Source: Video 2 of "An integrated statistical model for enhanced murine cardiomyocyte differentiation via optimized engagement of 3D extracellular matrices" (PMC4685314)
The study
The authors trap single mouse induced pluripotent stem cells in soft 3D poly(ethylene glycol) hydrogels with different mixes of collagen type I, laminin-111 and fibronectin, culture them without added soluble differentiation factors, and use a statistical design to ask how the mix affects differentiation into cardiomyocytes.

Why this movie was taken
It belongs to a set of three videos comparing calcium handling between gel formulations after 21 days of culture. Cells were loaded with Fluo-4 AM, a calcium indicator (shown in grey, brighter when calcium rises), and filmed live at 37 °C on a spinning disk confocal with a 20x objective. Single panel, no labels. Recordings were made at 15-30 frames per second for 30 to 120 s; the exact rate, duration and scale of this file are not given. Which condition is shown is not stated: it may be the model-predicted mix, another three-protein mix, a gel without matrix protein, or possibly the embryoid-body control grown attached to a dish.

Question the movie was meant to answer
Does intracellular calcium change over time in these cells, and if so where and with what time course?

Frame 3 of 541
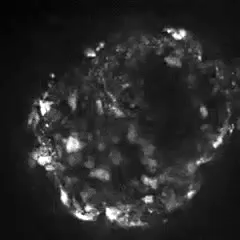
A multicellular colony sits at uneven levels of Fluo-4 signal, and some of its cells are probably already in mid-beat. Its rounded, lobed outline fits stem cells that multiplied and differentiated while confined in a soft gel, though an embryoid body is not excluded.

Inside living cells, esterases trap Fluo-4, which brightens when it binds calcium. If some cells have become cardiomyocytes, each action potential should open L-type calcium channels and trigger ryanodine receptors to release stored calcium; SERCA and the sodium-calcium exchanger then clear it. Gap junctions would spread that cycle, so neighbours would flash rhythmically and nearly together, perhaps with contraction. Immature or non-cardiac cells more often show slower, unsynchronised calcium rises through IP3 receptors. The recording tests which pattern, if any, appears here.

For now, the brightest cells lie mostly along the colony's edge, with a few inside, while many interior cells show dim, even signal. The edge may simply have taken up more dye, or some of its cells may be damaged and calcium-overloaded; fine puncta are probably dye in organelles or debris. The large dark interior region could be a fluid-filled cavity, as in cystic embryoid bodies, or tissue the dye did not reach. In the first image, one frame earlier, the cells just inside the edge notch were dimmer and the wall beside them lay further from this cavity, so the present level there is not a resting baseline.

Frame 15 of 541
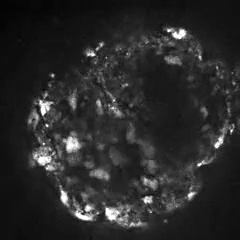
The notch cells clear one calcium transient, fire a second, and then spend the rest of this interval clearing that one. Fluo-4 just inside the notch falls from its starting high, jumps back within a single frame five frames after the first peak, and then sinks over about seven frames to a low level.

The wall by the notch is drawn toward the cavity at the second peak and eases out within two frames, well before calcium has finished falling. This fits a cardiomyocyte-like beat: calcium on troponin C lets the myofilaments shorten, then SERCA and the sodium-calcium exchanger clear it. Two peaks five frames apart (0.17-0.33 s if the recording rate was kept) are too quick for typical IP3-driven oscillations.

A cell on the cavity's outer wall, diffuse tissue at the cavity end opposite the notch, and some edge cells elsewhere fade with the notch after both peaks. They also stay raised after the wall has stopped moving, so they probably share the calcium cycle and are not merely carried through focus. A bright cluster at the edge beside that opposite end pulses too, two frames after each notch peak. Most other interior cells change little, which argues against bleaching or a whole-field dimming.

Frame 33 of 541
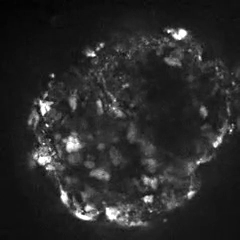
The notch cells fire two more full calcium transients, 12 frames apart (0.4-0.8 s if the recording rate was kept), and this frame catches the second near its peak. Their Fluo-4 signal climbs within one to two frames and falls over the next several, much more slowly than it rose.

That fast rise and slower decay fits L-type entry triggering ryanodine-receptor release, then SERCA and exchanger clearance. At each beat the nearby wall is drawn inward. At the first of them, calcium is already high one frame before the wall moves, the order expected if released calcium drives the contraction and hard to explain by focus shift. The interval is longer than the five frames between the previous two beats, so the rhythm is not fixed.

A cell on the cavity's outer wall, the tissue at the cavity end opposite the notch and some edge cells brighten at both beats, so several patches appear to fire together, probably through gap junctions. The bright edge cluster beside that opposite end behaves differently: it brightens about every 5-6 frames, twice as often as the notch. Its extra pulses come while the wall is still and the rest of the colony is low, so they are probably its own calcium transients and not an effect of contraction.

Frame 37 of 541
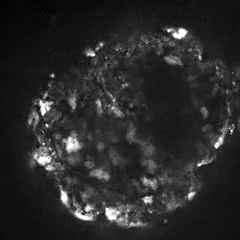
The calcium-active cells just inside the notch are now clearing the transient that was near its peak at the last frame. Their Fluo-4 signal drops most in the first frame or two, then fades slowly until little remains above the surrounding tissue. Over these four frames, about 0.13-0.27 s if the recording rate was kept, the nearby wall eases outward and then nearly stops.

Fast early clearance with simultaneous recoil fits a cardiomyocyte-like beat ending: SERCA probably takes most of the calcium back into the store while the exchanger exports some, calcium leaves troponin C and the myofilaments let go. Most of the recoil is over within two frames while the signal is still falling, so movement out of focus cannot explain all of the fade.

The cell on the cavity's outer wall fades in step with the notch cells, and the tissue at the opposite cavity end fades over the same frames, which supports the view that they share the beat. The bright edge cluster near that end does the opposite at the last frame: it flashes again while the notch is low, keeping its own, faster rhythm.

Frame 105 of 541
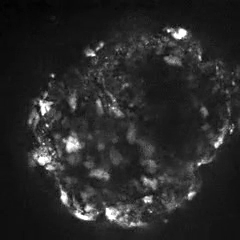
The notch cells keep beating throughout this interval and change tempo: three beats come about 10-11 frames apart, then a run of five at roughly 5-frame spacing, then a pause of about 14 frames and one more beat, which they are clearing at this frame. Each beat is a full Fluo-4 rise, and each draws the nearby wall toward the cavity. If the recording rate was kept, the spacing drops from about 0.4-0.7 s to 0.17-0.33 s.

During the fast run calcium does not return fully to its resting level before the next release, so the floor between beats is raised; it falls back in the pause, when SERCA and the exchanger have time to finish. The pause resembles overdrive suppression, in which fast beating leaves a pacemaker slow to recover (described in guinea-pig ventricle, PMC4332283), but one example cannot show that.

Tissue at the cavity end opposite the notch, a cell on the cavity's outer wall and some edge cells flash with the notch in both tempos, so the change affects a coupled network. The bright edge cluster near the opposite end mostly keeps its 5-6 frame spacing before and during the fast run. The rest of the colony may therefore be following that quick rate one-to-one in the run and every second beat outside it, although an independent pacemaker is possible.

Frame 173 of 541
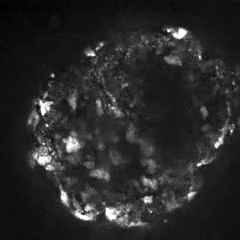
The coupled tissue beats twice at the slow 11-frame spacing and then enters a longer fast run: eight beats about 5 frames apart, the last of which it is clearing at this frame. Fluo-4 just inside the notch rises fully each time, and the wall is drawn toward the cavity with every beat and eases back after it.

Roughly 0.17-0.33 s per beat, if the recording rate was kept, leaves little time for clearance, so calcium stays above its slow-rhythm floor through the run. The peaks remain nearly as high as in slow beating, so the stores and channels recover well enough to keep up. That is quick SERCA and ryanodine-receptor cycling and fits cardiomyocyte-like cells.

The tissue at the opposite cavity end, the outer-wall cell and some edge cells flash with every fast beat, so the run is shared between patches. The bright edge cluster beside the opposite end goes quiet for about 17 frames before the run and then pulses once per notch beat throughout it. This one-to-one following suggests coupling, though it does not show which side leads. In other cardiomyocyte cultures, bursts of faster beats separated by pauses also occur on soft substrates (PMC4452796). Most other interior cells stay nearly steady.

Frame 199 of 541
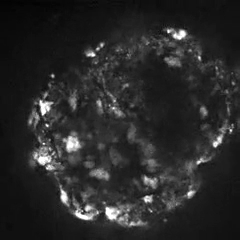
The fast run has ended: the notch cells rest for about 15 frames, beat once, and beat again about 13 frames later, near its peak at this frame (0.4-0.9 s between the two if the recording rate was kept). Their Fluo-4 signal is low at first, rises, has lost most of its height within about four frames, stays low, and is high again now. The first pause is longer than the usual 11-frame interval, as after the earlier run, which makes a recovery delay after fast beating more plausible.

At both beats the notch is drawn toward the cavity. At the second, calcium is already near its peak one frame before the wall moves. The cell on the cavity's outer wall and the tissue at the opposite cavity end brighten with each beat as well as shifting inward. Their signal outlasts the movement, so they are probably firing, not just being pulled. Edge cells on the side away from the cavity brighten too while moving less.

The bright edge cluster beside the opposite end flashes before each of these notch beats, while the wall is still. It therefore has activity that does not always reach the contracting tissue, as expected if conduction between them is partly blocked or weak.

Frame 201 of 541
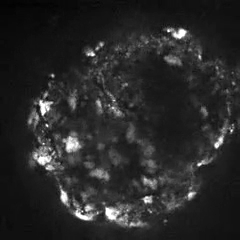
The notch cells are now clearing the rise seen at the last frame, and the tissue around the cavity is relaxing with them. Their Fluo-4 signal falls over both steps, leaving a faint strand beside the notch. Meanwhile the nearby wall swings outward, moving further in the first step than in the second. Two frames span about 0.07-0.13 s if the recording rate was kept, which fits SERCA and exchanger clearance with elastic recoil better than slow IP3 signalling.

The cell on the cavity's outer wall and the tissue at the end opposite the notch shift slightly away from the cavity and fade as well. Their calcium is still raised once the wall is back in place, so loss of focus is not the main cause; they are clearing the same beat. The bright edge cells beside the notch move outward too and lose some of the brightness they gained with the contraction, so part of the change at the edge does come from movement.

The bright edge cluster beside the opposite end flashes in the first frame, just after the notch peak, and is fading by the second.

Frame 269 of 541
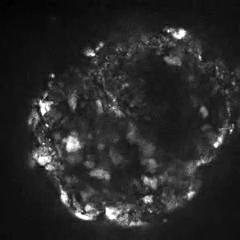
The notch cells beat seven times across this interval and are at a calcium peak at this frame. Most beats are 11-13 frames apart, about 0.4-0.9 s if the recording rate was kept, with one close pair only 4 frames apart in between. Fluo-4 rises fully each time, and the nearby wall is drawn toward the cavity with it.

The close pair and the roughly 13-frame wait after it look like a single extra beat inserted into a slow rhythm. An early depolarisation arriving from elsewhere, or an early firing of the local pacemaker, could do this. Calcium had fallen only partway before the second of the pair, yet that beat rose to a similar height, so release was still available.

The tissue at the cavity end opposite the notch, the outer-wall cell and some edge cells flash with the notch beats, so the activity is shared by several patches of the colony. The bright edge cluster near the opposite end pulses more often than the notch, nine times in these 68 frames, and several of its pulses come with no contraction. Most other interior cells hold nearly steady, and no lasting calcium build-up appears.

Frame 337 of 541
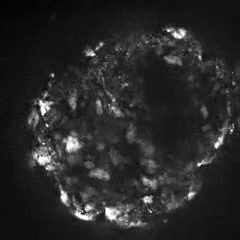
The coupled tissue settles into its slow rhythm: six beats, five of them 11-12 frames from the one before and one an extra beat after only 6, ending low and relaxed at this frame. Each beat is a full Fluo-4 rise just inside the notch with the wall drawn toward the cavity, and each is largely cleared within about four to six frames.

This steadiness (about 0.4-0.8 s per beat if the recording rate was kept) fits a pacemaker firing regularly and SERCA and the exchanger restoring resting calcium every time. There is no gradual calcium decline in the notch cells; they fall to nearly the same floor after each slow beat.

The tissue at the opposite cavity end, the outer-wall cell and some edge cells keep flashing with the notch. The bright edge cluster near that end has changed: it now pulses at most about once per notch beat and sometimes not clearly at all, where earlier it fired about twice. Its extra beats have therefore mostly dropped out, either because its own pacemaking slowed or because the colony's beat now resets it. Most other interior cells stay steady.

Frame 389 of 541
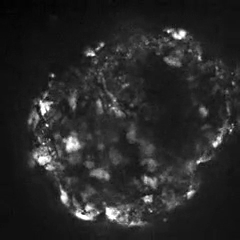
The notch cells beat seven times and are at a calcium peak, with their wall contracted, at this frame. Two intervals of about 10 frames are followed by a short acceleration, with beats 7, 5 and 5 frames apart, and then one more interval of about 10 frames. If the recording rate was kept, the beat spacing ranges from about 0.17 to 0.7 s.

The colony therefore switches again between two tempos, one about twice as fast as the other. A near two-to-one ratio is what partial conduction block produces, when every second impulse from a fast source fails to invade the tissue; the bright edge cluster, which earlier kept the fast rate, is a candidate source. A single pacemaker that shifts rate is also possible.

The tissue at the cavity end opposite the notch brightens with each of these beats, roughly a frame after the notch at the last one, and stays raised after the wall has relaxed. This makes it a second calcium-active patch, probably coupled to the first, and movement through focus is not enough to explain it. The outer-wall cell also flashes. Most other interior cells hold steady.

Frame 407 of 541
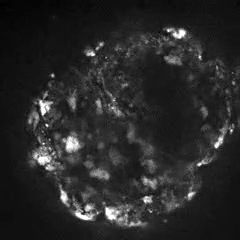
The notch cells beat three more times in quick succession, 4-5 frames apart, and are clearing the last of these beats at this frame. Their Fluo-4 patch falls from the peak at the last frame, then rises and falls three times, and each rise starts before the previous one has been fully cleared. The spacing is about 0.13-0.33 s if the recording rate was kept, so the tissue is back in its fast tempo.

The wall is drawn toward the cavity with each rise and eases outward with each fall, as expected of excitation-contraction coupling. At the second of the three, calcium is high a frame before the wall is pulled in. Such quick turnover fits ryanodine-receptor release and SERCA uptake better than slow IP3 signalling.

The tissue at the opposite cavity end flashes with each of these beats. In the second it is still low when the notch is already high and brightens one frame later, as if the beat reaches it with a delay. The outer-wall cell and some edge cells brighten too, and the bright edge cluster beside the opposite end pulses three times. The fast beats are therefore shared across the colony.

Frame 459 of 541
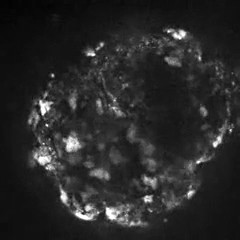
The notch cells end one fast run, pause for about 15 frames, and start another, which is still under way at this frame near a calcium peak with the wall drawn in. Nine beats fall in this interval: two that finish the earlier run, one after the pause, another 7 frames later, and then five at about 5-frame spacing (about 0.17-0.33 s if the recording rate was kept). Wall contraction accompanies each one.

This is the third long pause to follow a fast run, which strengthens the idea that fast beating leaves the pacemaker slow to recover, as in overdrive suppression. It could instead mark the moment when a fast source stops getting through.

The tissue at the cavity end opposite the notch does something new: within the last run it stays dark for three successive notch beats and then flashes again, although the wall contracts each time. Contraction alone therefore does not make it brighten, which means its flashes elsewhere are mostly real calcium transients. The beat probably failed to invade this patch, a local conduction block at high rate, while the outer-wall cell and edge cells went on flashing. Most other interior cells hold steady.

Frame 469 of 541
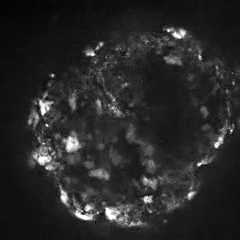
The notch cells clear the beat they began with, fire one last beat of the fast run, and then go quiet, ending low and relaxed. Their Fluo-4 patch is close to its floor after about three frames, jumps back one frame later to the same height as before, and then falls over the next six frames with no further rise. The nearby wall follows: outward, toward the cavity with the second rise, then outward again, as expected if calcium binding to troponin C drives shortening and SERCA uptake ends it.

The two peaks lie four frames apart (0.13-0.27 s if the recording rate was kept). Because the second is as bright as the first, the stores and release channels had recovered enough within that time, so exhausted stores are not an obvious reason for the run to stop.

The tissue at the opposite cavity end, the outer-wall cell and some edge cells brighten with the second beat and fade after it. The bright edge cluster brightens strongly one frame before the notch peak. It could have triggered this beat, but its timing against the notch has varied too much to say so.

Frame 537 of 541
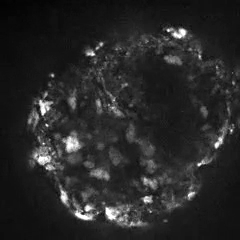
The colony returns to its slow rhythm: after a pause of about 16 frames from the last fast beat, the notch cells fire five times, 11-13 frames apart, and are low and relaxed at this frame. Each beat is a full Fluo-4 rise with the wall drawn toward the cavity, followed by clearance to a resting level that is slightly lower than early in the recording. The spacing is about 0.4-0.9 s if the recording rate was kept.

Long pauses have now followed most of the longer fast runs, and the slow rhythm resumes after them. A pacemaker that needs time to recover after being driven fast would behave this way.

The tissue at the opposite cavity end flashes again with each beat, so its earlier failures were temporary and came only at the fast rate, when less time was available for recovery. The outer-wall cell and some edge cells flash too. The bright edge cluster pulses near most of these beats, with an occasional extra pulse of its own. The whole field has dimmed by only about five percent since the start, so bleaching is slight, and it would not produce repeated rises in any case.

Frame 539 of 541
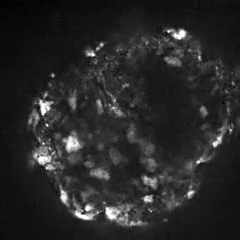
The notch cells fire again, on time for the slow rhythm, and calcium rises before the tissue moves. Their diffuse Fluo-4 patch brightens in the first frame while the wall beside it has barely shifted. In the next frame, the wall and the bright edge cells are pulled clearly toward the cavity, and the patch already looks slightly past its brightest.

This order supports excitation-contraction coupling: released calcium must bind troponin C before myofilaments shorten, and a lag near one frame (0.03-0.07 s if the recording rate was kept) is plausible. It also weakens the focus-shift explanation, since the notch brightening starts before most of the movement. Edge cells on the side of the colony away from the cavity brighten in the same first frame, and so does the bright edge cluster opposite the notch, again before most of the contraction.

The tissue at the cavity end opposite the notch brightens only in the second frame. The same delay of up to a frame has marked its slow beats through the recording, and it has stayed dark during contractions before, so a later arrival of the beat, probably through gap junctions, explains this better than movement. One frame is the limit of what the recording can time.

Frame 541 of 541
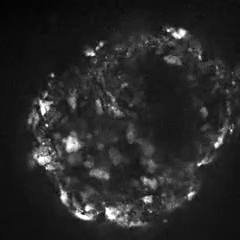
The notch cells are clearing the beat that began just before this interval, and their wall relaxes ahead of them. Their Fluo-4 patch falls in both frames but still holds about a quarter of its rise at the end. The bright edge cells beside it swing outward mainly in the first frame, then almost stop.

Calcium therefore outlasts the contraction. Averaged over the slow beats, about half of the notch signal is gone one frame after the peak and the rest takes six or seven more, while the wall is back within about two. SERCA probably does most of the clearing, with the exchanger exporting some. Calcium leaving troponin C lets stretched neighbours and matrix recoil, although Fluo-4 itself can delay the apparent fall.

The tissue at the cavity end opposite the notch loses most of its signal in the first frame and keeps falling in the second, so no later fading can be claimed for this beat. The outer-wall cell and some edge cells fade too.

The movie ends as it has run throughout, with fast, contraction-linked calcium transients shared by several patches while most other interior cells change little. Cardiomyocyte identity is likely but would need marker staining.

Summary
In this colony, several patches of tissue release and clear calcium together, beat after beat, and the cavity wall contracts with them. The clearest patch lies just inside the notch: its Fluo-4 signal rises within one to two frames, loses about half its height one frame after the peak and needs six or seven more to reach the floor. It fires 64 times between frames 3 and 538, and a wall contraction accompanies every beat.

The beating has two tempos. In the slow one, beats are usually 10-13 frames apart (0.33-0.9 s if the recording rate was kept). In fast runs (frames 71-90, 137-171, 369-379, 389-413 and 435-463) they are 4-6 frames apart (0.13-0.4 s). Pauses of 14-16 frames followed four of the five runs.

Tissue at the cavity end opposite the notch, a cell on the cavity's outer wall and some edge cells fire with the notch. A bright edge cluster near that opposite end also pulses, often about every 5-6 frames early on even when the rest beats at half that rate. The likely mechanism is cardiomyocyte excitation-contraction coupling: L-type channel entry triggers ryanodine-receptor release, calcium on troponin C lets myofilaments shorten, and SERCA and the sodium-calcium exchanger end the beat. None of these molecules is imaged. No lasting calcium build-up appears, and most other interior cells change little.

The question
Yes, calcium changes over time, as fast, repeated, partly synchronised transients in several parts of the colony. The movie answers this clearly: frames 16-37, 137-171, 435-469 and 537-541 show it best. Focus shift cannot be the main cause, because Fluo-4 can rise a frame before the wall moves (21-22, 398-399, 538-539), stays raised after the wall has relaxed, and sometimes changes without any movement (16, 27, 195).

Companion movies of the set, whose conditions are also not stated, bracket this behaviour. In Video S1 most of a smaller colony flashes every 31-38 frames, while Video S3 shows no beat-like transients by the same kind of measurement. The frame rate is unstated. If this file is a complete, unresampled recording, 541 frames in at least 30 s means no more than 18 frames per second, giving slow beats about every 0.6-0.8 s and fast ones about every 0.3 s. Fluo-4 is not ratiometric and some bright cells are saturated, so calcium concentrations stay unknown. The movie cannot identify the gel condition or prove cardiomyocyte identity.

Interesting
First, the fast and slow tempos differ by roughly two to one, and the bright edge cluster kept close to the fast rate while the rest beat slowly (frames 5-67). It may be a fast pacemaker whose every second impulse fails to invade the contracting tissue, with fast runs when conduction succeeds. My confidence is moderate that the cluster fires separately, and low that it drives the colony, since its timing against the notch varies and later it mostly slows. Bursts of faster beats separated by pauses occur in cardiomyocyte cultures on soft substrates (PMC4452796). Silencing the cluster with a laser, or blocking gap junctions, would test this.

Second, the tissue opposite the notch fires up to a frame later than the notch, and in one fast run it missed three successive beats (440, 445 and 449) while the wall still contracted. Delayed conduction with local block at high rate fits well; my confidence is fairly high that this patch is active, moderate for the block. Faster imaging under blebbistatin with a voltage dye would show it directly.

Third, pauses after most fast runs resemble overdrive suppression, which rapid pacing produces in guinea-pig hearts (PMC4332283). Confidence is low to moderate, because one run (ending at 379) was followed by only 10 frames. Driving the colony at the fast rate and timing the first spontaneous beat afterwards, with and without sodium-pump inhibition, would test it.

